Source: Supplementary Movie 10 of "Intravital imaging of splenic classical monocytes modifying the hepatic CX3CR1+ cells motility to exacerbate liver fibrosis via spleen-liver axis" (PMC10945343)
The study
The authors use intravital imaging in mice with liver fibrosis, induced by repeated CCl4 injections, to study where CX3CR1+ cells (mostly monocytes/macrophages) are located and how they move, and how the spleen and liver are linked in this disease.

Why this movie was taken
It is part of a cell-tracking experiment in CX3CR1-KikGR mice, whose CX3CR1+ cells carry a fluorescent protein that turns from green to red under 405 nm light. Only the exposed spleen was illuminated; 24 h later the exposed liver of the living, anaesthetised, CCl4-treated mouse was filmed. Green: unconverted CX3CR1+ cells (KikGreen), treated as hepatic. Red: CX3CR1+ cells photoconverted in the spleen (KikRed). No vessel label is listed for this movie. Single panel, spinning disk confocal, 20×/0.75 NA objective. White arrow: a KikRed cell; the white box marks a region of interest. The printed clock runs from 00:00 to 51:32, read as min:s (142 frames, about 22 s apart if evenly spaced). Scale bar 50 µm.

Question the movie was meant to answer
How does a spleen-labelled red cell behave over time in the fibrotic liver, and how is it positioned relative to the green cells around it?

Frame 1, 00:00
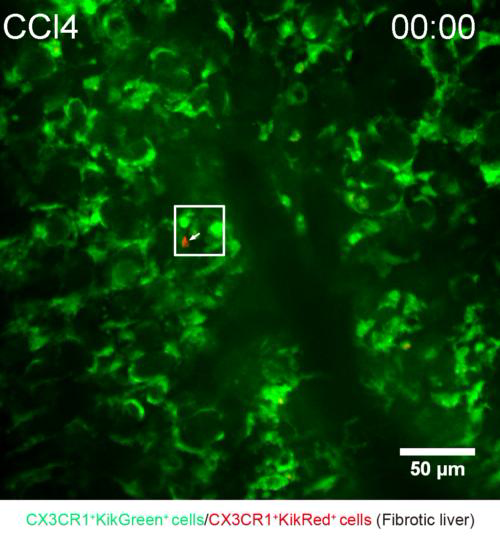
In this fibrotic liver, resident and recruited CX3CR1+ phagocytes share the tissue, and photoconversion gives the spleen-derived ones a birthmark. Repeated CCl4 kills hepatocytes; in this model, monocytes from bone marrow and spleen are known to enter through vessels and become macrophages that clear debris and can promote or resolve scarring. A KikRed cell here must have been in the illuminated spleen a day earlier, assuming no stray conversion. KikGreen only means unconverted, so such a cell could be hepatic or a later arrival from blood.

The KikGreen population is already dense and looks settled: many cells are branched or bend into crescents and rings around dark, rounded spaces, probably hepatocytes or their remnants. They cluster on both sides of a cell-poor band, which could be a vessel or scar septum; without a vessel label this is unresolved.

Spleen-derived cells are rare. The arrowed KikRed cell is small, about 5 by 8 µm in this optical section, tapered and unbranched, more like a recent monocyte than a spread macrophage. It lies near the band's edge, roughly 12 µm from a rounded KikGreen cell. Whether it crawls, is carried by flow, or stays beside these neighbours cannot be told from one frame.

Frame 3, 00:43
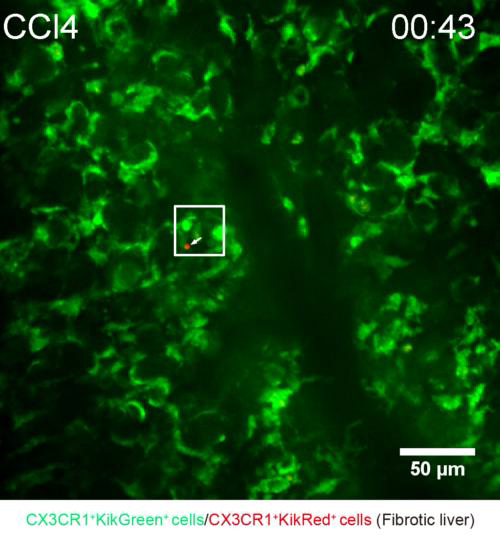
The spleen-derived cell is being held in place, not swept along. Over 43 s it stays about 13-14 µm from the same rounded KikGreen neighbour, whereas a cell loose in flowing sinusoidal blood would normally leave the field within seconds. It is therefore probably attached to a vessel wall, lodged in a narrow sinusoid or already in the tissue. Its small displacement of 3-4 µm is mostly shared with the surrounding KikGreen cells, so breathing or drift of the liver explains it better than crawling.

Its KikRed profile does change: the tapered end is already gone at 00:21, leaving a compact spot about 3-4 µm across. The cell may have withdrawn a protrusion, as monocytes do when they pause or probe, but the moving tissue could also have put a thinner slice of it in focus. A spot this small is unlikely to be a whole monocyte, and a KikRed fragment is also possible.

The branched and crescent-shaped KikGreen cells keep their shapes and arrangement, as expected of settled macrophages.

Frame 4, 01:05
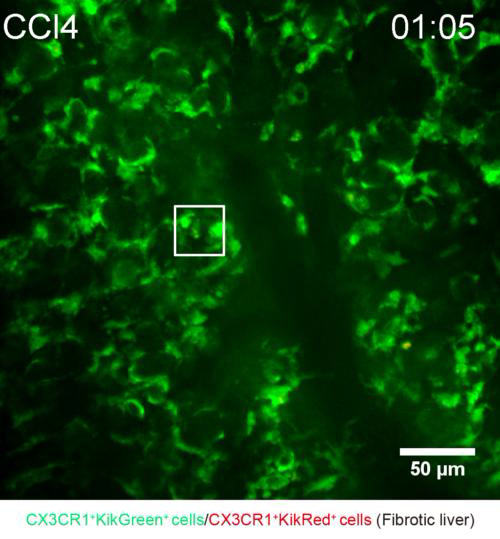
The spleen-derived cell is no longer in the imaged plane, so whatever held it for the first 43 s was brief or only kept it in view temporarily. Its KikRed spot is gone within about 22 s, while the two bright KikGreen cells flanking its site keep their shapes and spacing, moving only 1-2 µm with the tissue. A patrolling monocyte could have detached into sinusoidal flow or crawled up or down. Equally, because only a 3-4 µm profile was showing, a slight focus shift could hide it. No path of departure is visible, so these remain open.

The faint mixed KikGreen/KikRed speck between those neighbours is not the cell relocated: it was already there at 00:43, about 10 µm away. It could be a partly converted cell, engulfed material or autofluorescent pigment in a macrophage. A similar spot across the cell-poor band now looks redder, perhaps also from a focus change. The KikGreen network is otherwise unchanged.

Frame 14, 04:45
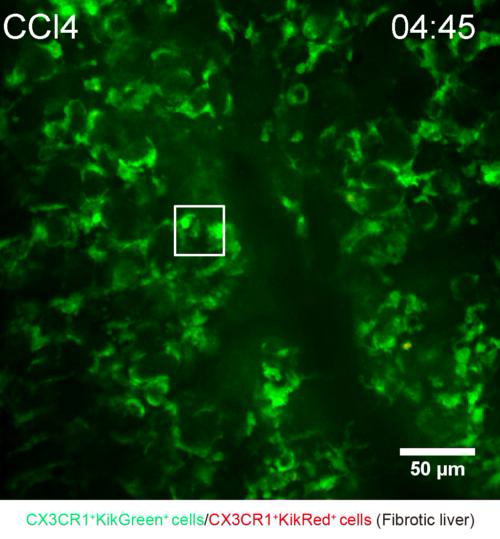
One KikGreen cell crawls through the tissue across the band and joins a loose cluster at its edge, so the CX3CR1+ network is less settled than I suggested. A faint, elongated profile at 01:05 becomes a compact, irregular cell by 01:49, travels roughly 22 µm by 03:39 and contacts the cluster. By 04:45 it can no longer be distinguished within a rounded, rosette-like group. About 12 µm/min, with changing shape while nearby macrophages stay put, indicates active migration rather than drift, and matches crawling monocytes in other vessels. Its route could be a sinusoid. Attraction to a dying hepatocyte or neighbouring phagocytes is a guess; being unconverted does not prove hepatic origin.

The arrowed spleen-derived cell has not returned, and its two bright KikGreen neighbours remain. The mixed KikGreen/KikRed spot across the band stays fixed beside its cluster, fitting a lodged cell or retained material better than a patrolling one.

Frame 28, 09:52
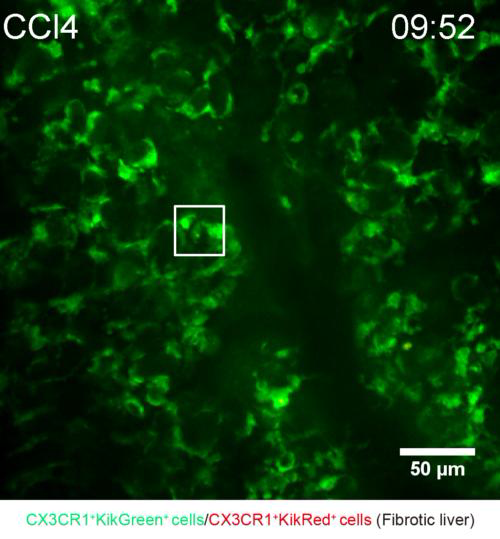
The spleen-derived cell has probably stayed near its original site, lodged or adherent, and drops out of view as it or the tissue shifts in depth. A faint, tiny KikRed spot returns from 05:28 to 06:34, clearest at 05:50, about 12 µm from the same rounded KikGreen cell and within roughly 2 µm of its first position relative to that neighbour. The place is marked again at 07:40-08:02, but almost no KikRed can be seen there, and none through 09:52. Detachment into blood at 01:05 now looks unlikely, though a retained fragment or a second cell at that spot remains possible.

Elsewhere, KikGreen cells keep moving. An irregular cell at the edge of the bright cluster crawls about 11 µm in under two minutes, rounds up against it by 06:34, then merges into its outline by about 08:00, probably spreading on or among its neighbours. The small mixed KikGreen/KikRed spot in this cluster, present since the first frame, stays with it, so spleen-labelled material may lie there, either in a partly converted cell or engulfed. Across the band, other cells change shape, while most branched macrophages hold position.

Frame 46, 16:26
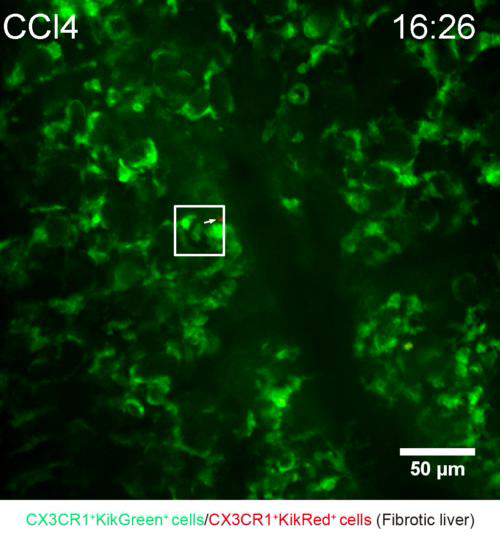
The spleen-derived signal now appears at two new places, so this interval fits a cell that crawls locally better than one fixed at its original site. At 11:19-11:41 a short, clearly KikRed profile, about 5 by 3 µm, stands at the tip of the dim KikGreen crescent between the flanking pair, roughly 9 µm from the rounded neighbour and 15-16 µm from the starting site. It is out of view from 12:03, then shows again at 16:04 about 14 µm farther on, beside the bright KikGreen neighbour at the band edge. By 16:26 it has slid another 1-2 µm and lies about 8 µm from that cell's centre and over 20 µm from the rounded one. The flanking cells keep their spacing, so tissue drift cannot account for these shifts. No continuous path was seen, and a second cell or fragment is still possible.

Across the band, a KikGreen cell shows clear migration. It is compact at the cluster's margin at 13:09, bends into a crescent by 14:15, stretches into a thin strand by 15:21, then blends into the cluster. Its progress of roughly 10 µm/min while flattened along the edge suggests adhesive crawling, perhaps along a vessel wall. The mixed spot nearby stays put, consistent with retained material.

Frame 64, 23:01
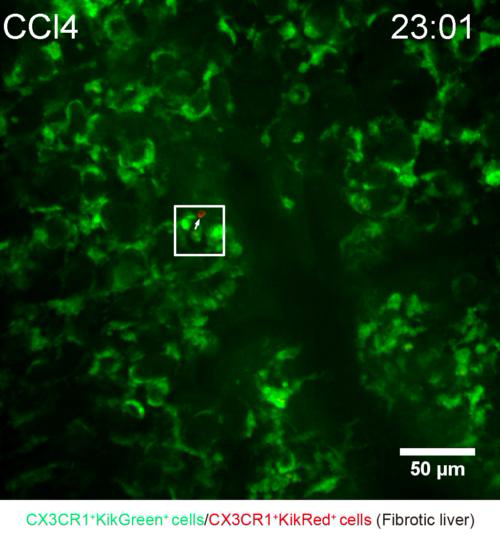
The spleen-derived cell is most likely probing a small area at the band edge, now doubling back. Its KikRed fades against the bright neighbour by 16:48, and only a weak mixed glint is marked on that cell's band-facing side at 18:16. After more minutes unseen, a pinpoint KikRed spot reappears at 21:55, about 7 µm from its 16:26 position. It then moves about 6 µm in 22 s, and by 23:01 it is a profile about 4 by 6 µm. It now lies about 12 µm from the rounded KikGreen neighbour, within 5 µm of where it stood at 11:41 but on the opposite side of that neighbour from its starting site, some 21 µm away.

This return supports local back-and-forth crawling, as adherent monocytes do elsewhere, over permanent lodging. The flanking KikGreen cells hold position, so in-plane tissue drift cannot explain the shift. The larger profile probably means more of the cell has entered the focal plane. A second cell remains possible, and no stable contact with its neighbours is visible.

A KikGreen cell inside the band elongates, then shortens again with little net travel, so it is probably anchored. At 19:43 a faint streak about 25 µm long lies along the band's axis in one frame, as if flow carried a cell past during exposure. Most other macrophages keep their places.

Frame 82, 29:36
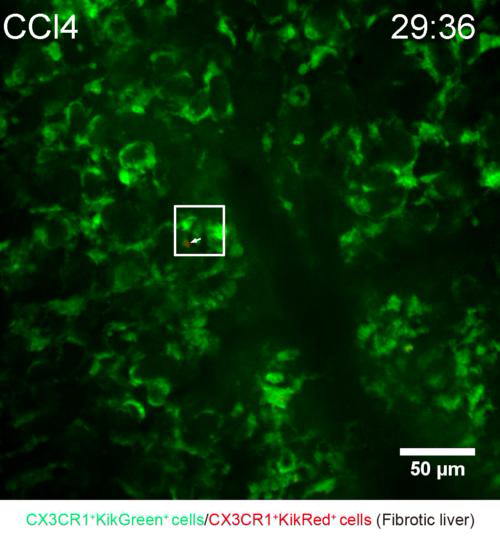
The spleen-derived signal crawls between its KikGreen neighbours and ends up back at the site where it was first seen. From beside the rounded neighbour, it waits until 23:45, moves about 9 µm by 24:07, brushing that cell's edge, then another 5 µm by 25:13 through the gap toward the dimmer crescent. It is out of view at 26:18. At 27:24-28:30 it lies about 22 µm from its 23:01 place and, relative to the neighbours, within about 2 µm of its 00:00 place; it is 7 µm long at 28:08. At 28:52 a KikRed speck lies about 9 µm beyond while a faint mixed signal stays behind, and by 29:36 one profile is back at the site. One cell stretching and retracting would do this, but so would a second cell or fragment lodged here. The pauses resemble monocyte patrol behaviour known elsewhere; brief apposition does not prove signalling.

Two KikGreen cells arrive near the bright cluster: a compact one appears by 27:02 about 29 µm away and stays separate, while an oval one reaches the cluster by 28:30. Elsewhere, a KikGreen arc that half enclosed a dark, roughly hepatocyte-sized space now runs most of the way round it, with a bright, rounded cell against its side by 29:36. Macrophages may be spreading around an injured hepatocyte, although a change of focus could contribute.

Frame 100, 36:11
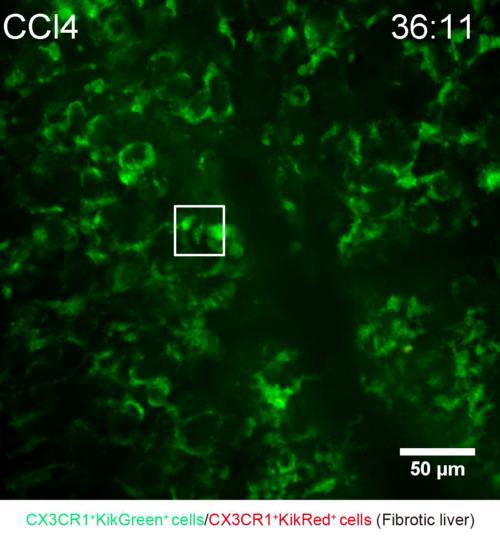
The spleen-derived cell ends its pause and shifts toward the band before leaving view, so the stop was temporary. It stays within about 2 µm until 30:42 while fading and is unseen at 31:03. A clear KikRed speck appears at 31:25 about 13 µm away, nearer the bright band-edge neighbour, then fades in place at 31:47. A run of about 18 µm/min fits a crawling monocyte, but a second cell or fragment could also give it. From 32:09 it is unseen. The flanking KikGreen cells hold position, so it probably left the focal plane. A KikGreen crescent between the pair sharpens afterward, with no KikRed in it that would suggest uptake.

The oval KikGreen cell on the bright cluster is apparently being incorporated. It touches the cluster by 30:42, shrinks to a knob by 32:53, narrows to a stalk by 33:59, and is gone by 36:11, leaving a notch between branched arms. It could have flattened among its neighbours or slipped deeper; nothing here shows engulfment. The compact cell beside the cluster, there since 27:02, rounds up, thins at 31:25, and a cell is last seen nearby at 33:15. Staying for minutes with changing shape means crawling, not passive transit. The KikGreen ring around the dark space closes by about 35:05. Across the band, the mixed spot stays lodged.

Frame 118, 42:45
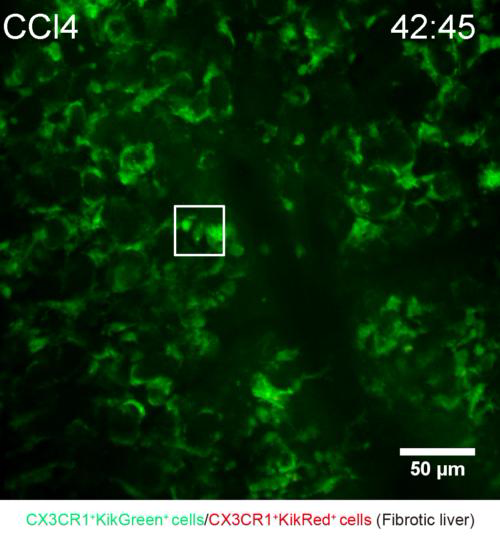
The spleen-derived signal resumes crawling past its KikGreen neighbours. Unseen until 38:22, it returns as a speck at the rounded neighbour's edge at 39:06, and at 39:28 as two KikRed specks about 7-8 µm apart: perhaps two ends of one stretched cell partly in focus, but two cells or fragments would weaken my single-cell reading. One speck lies above the KikGreen crescent at 40:34 and edges on slowly until 41:17. In the next 22 s it appears about 9 µm ahead, skirting the bright band-edge cell, where it lingers through 42:01, eases back about 3 µm by 42:23, and is unseen at 42:45. Its flanking neighbours hold position, so a mean of roughly 11 µm/min from 40:34 to 41:39, with a slow and then a fast step, suggests crawling with only brief contact, not uptake.

Inside the band, a compact KikGreen cell sharpens by 37:16, moves about 8 µm along the axis by 39:28, then reverses about 14 µm by 41:39. This resembles monocyte patrolling along a vessel wall, though the band remains unidentified. Another is visible only at 39:28, consistent with rapid transit. On the far edge, a thin KikGreen strand becomes a broad body, either by contraction or by a cell joining it.

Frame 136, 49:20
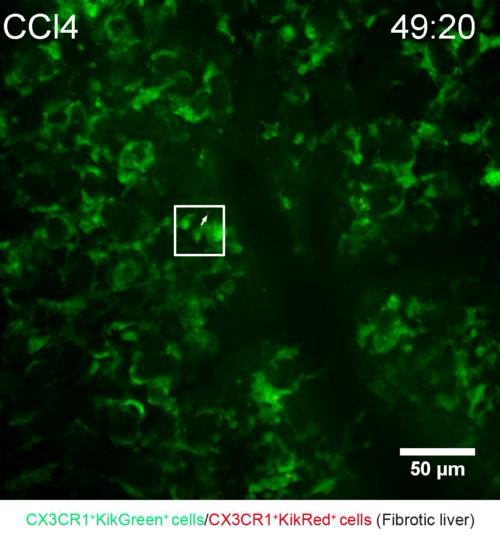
The spleen-derived cell keeps patrolling the same small neighbourhood, doubling back rather than leaving. A mixed KikRed/KikGreen speck lies against the band-facing side of the bright neighbour at 43:51, stays there, turns strongly KikRed at 45:19 and fades by 45:41. The faint signal marked between the flanking pair at 46:03 coincides with the mixed speck already resident in the KikGreen crescent, so it cannot be assigned to the cell. By 46:46 a thin KikRed profile lies above the crescent, about 19 µm from the 45:19 place; if this is one cell, it covered that at 13 µm/min or faster. It fills out by 47:08, moves about 6-7 µm toward the pair, and from 47:52 to 48:58 holds still as a rounded profile of 4-5 µm, about 11 µm from the rounded neighbour. It then backs off 5-6 µm and almost fades by 49:20. Speeds of 2-21 µm/min are reported for crawling CX3CR1+ monocytes (PMC4072804). Its bright return makes stray pigment less likely, but the fading gaps still allow two cells. Its neighbours stay put, and no engulfment is seen.

On the far edge, the broad KikGreen body opens into a dimmer, irregular form by 44:57, so it probably spread or partly left the plane. At 43:51 only, a KikGreen streak about 25 µm long lies along the band's axis beside the bright cluster, as expected if flow carried a cell during exposure.

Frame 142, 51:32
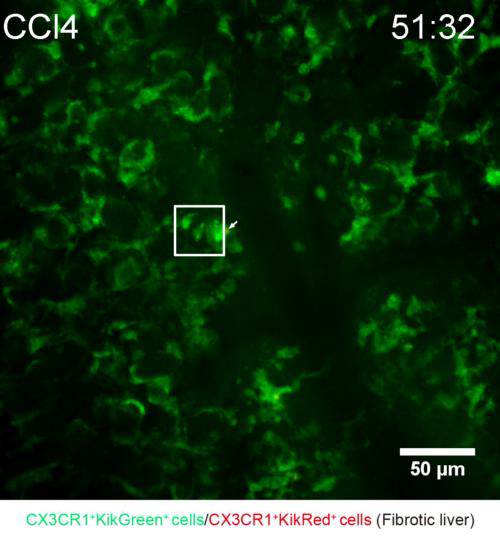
The spleen-derived cell probably makes one more short run, then pauses against a familiar neighbour. Its KikRed signal is unseen at 49:42, reappears by 50:04 about 15-16 µm away, on the band-facing side of the bright KikGreen cell, and is marked there through 51:32. It used this site at 43:51-45:19, so one cell revisiting a small territory remains the best reading, though the unseen step leaves a second cell possible. The repeated contact shows closeness, not signalling; the mixed signal may partly be overlap, and no uptake is visible.

The band now looks more like a perfused vessel than a scar septum. A KikGreen cell draws a streak about 40 µm long along its axis at 51:10, as expected if flow carried it during exposure. What looks like one dim KikGreen cell moves along the dark side channel that joins the band, advances about 14 µm by 50:04, then appears about 30 µm farther on, bright and round inside the band at 50:26. It lingers until 50:48 and is gone by 51:10. This path fits crawling through a tributary, then a faster slip into the larger channel. On the far edge, the irregular KikGreen body thickens and brightens again by 51:32, while another compact cell shows in the band only in that last frame.

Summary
In this fibrotic liver, a largely stable network of CX3CR1+ phagocytes coexists with a smaller motile population. Most branched and crescent-shaped KikGreen cells keep their places for 51 min, as expected of macrophages stationed around injured parenchyma. Others crawl: one travels about 22 µm and joins a cluster by 04:45, another flattens along the far edge of the band at 13:09-15:21, and one reverses direction inside the band at 37:16-41:39. One-frame streaks along the band at 19:43, 43:51 and 51:10, and a cell that seems to enter it from a side channel at 49:42-50:48, suggest that the band is a perfused vessel. In another CCl4 liver of this study, CD31 outlines a similar dark, branching band as a vessel.

Spleen-derived cells are rare. The KikRed signal starts 12-14 µm from a rounded KikGreen cell and is lost by 01:05. It returns near that site at 05:28-06:34, beside the crescent between the flanking pair at 11:19-11:41, at the band-edge neighbour at 16:04-16:48, and above the pair at 21:55-23:45. It passes between its neighbours at 24:07-25:13, is back at its first site at 27:24-30:42, and appears elsewhere in the neighbourhood at 31:25, 39:06-42:23, 43:51-45:19 and 46:46-49:20. It ends against the band-edge neighbour at 50:04-51:32. Local crawling with pauses and depth changes is the best reading.

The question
The movie answers partly. The spleen-labelled signal stays within a neighbourhood roughly 35 µm across, alternating pauses with runs that average about 11-18 µm/min, while the flanking KikGreen cells hold position. Single 22 s steps reach about 9 µm. Speeds of 2-21 µm/min are reported for crawling CX3CR1+ monocytes (PMC4072804). It lies about 12 µm from the rounded neighbour at 23:01, brushes past it at 24:07, and abuts the band-edge cell at 43:51-45:19 and 50:04-51:32. It also revisits its first site and the area above the crescent. Proximity is therefore repeated, but contact is brief or lasts a minute or two, and no engulfment is seen. The signal is visible in fewer than half the frames, and it splits into two parts at 28:52 and 39:28. One cell therefore cannot be proved: a lodged cell or fragment at the first site plus a moving one would fit too. The frames cannot show signalling or whether the cell lies inside a vessel.

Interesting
1. A KikGreen arc around a dark, hepatocyte-sized space begins to extend at about 19-20 min, runs most of the way round by 29:36, closes by about 35:05 and persists to 51:32. Macrophages may be enclosing a dying hepatocyte; rings of this kind are described in fatty liver disease (PMC13459755). I am fairly sure of the change, but less sure of the cause, since focus could contribute. Z-stacks with hepatocyte-membrane and death dyes would test this.

2. Mixed KikGreen/KikRed spots stay with two clusters. The one across the band holds through about 39:50 and then dims; bleaching may contribute, as the KikGreen signal also falls by about a third over the movie. They could be engulfed spleen-cell material, partly converted cells or autofluorescent pigment. Their persistence is fairly clear, their identity is not. Spectral imaging, mice without photoconversion and lysosome staining would separate these.

3. KikGreen cells crawl to clusters and then lose their separate outlines, as at 04:45, 08:00 and 36:11, suggesting recruitment and spreading at lesion sites. Arrival is fairly certain, integration is not. Sparse multicolour labelling would follow individual cells, chemokine-receptor blockade would test attraction, and repeating the movie with a vessel dye would show whether their routes are intravascular.

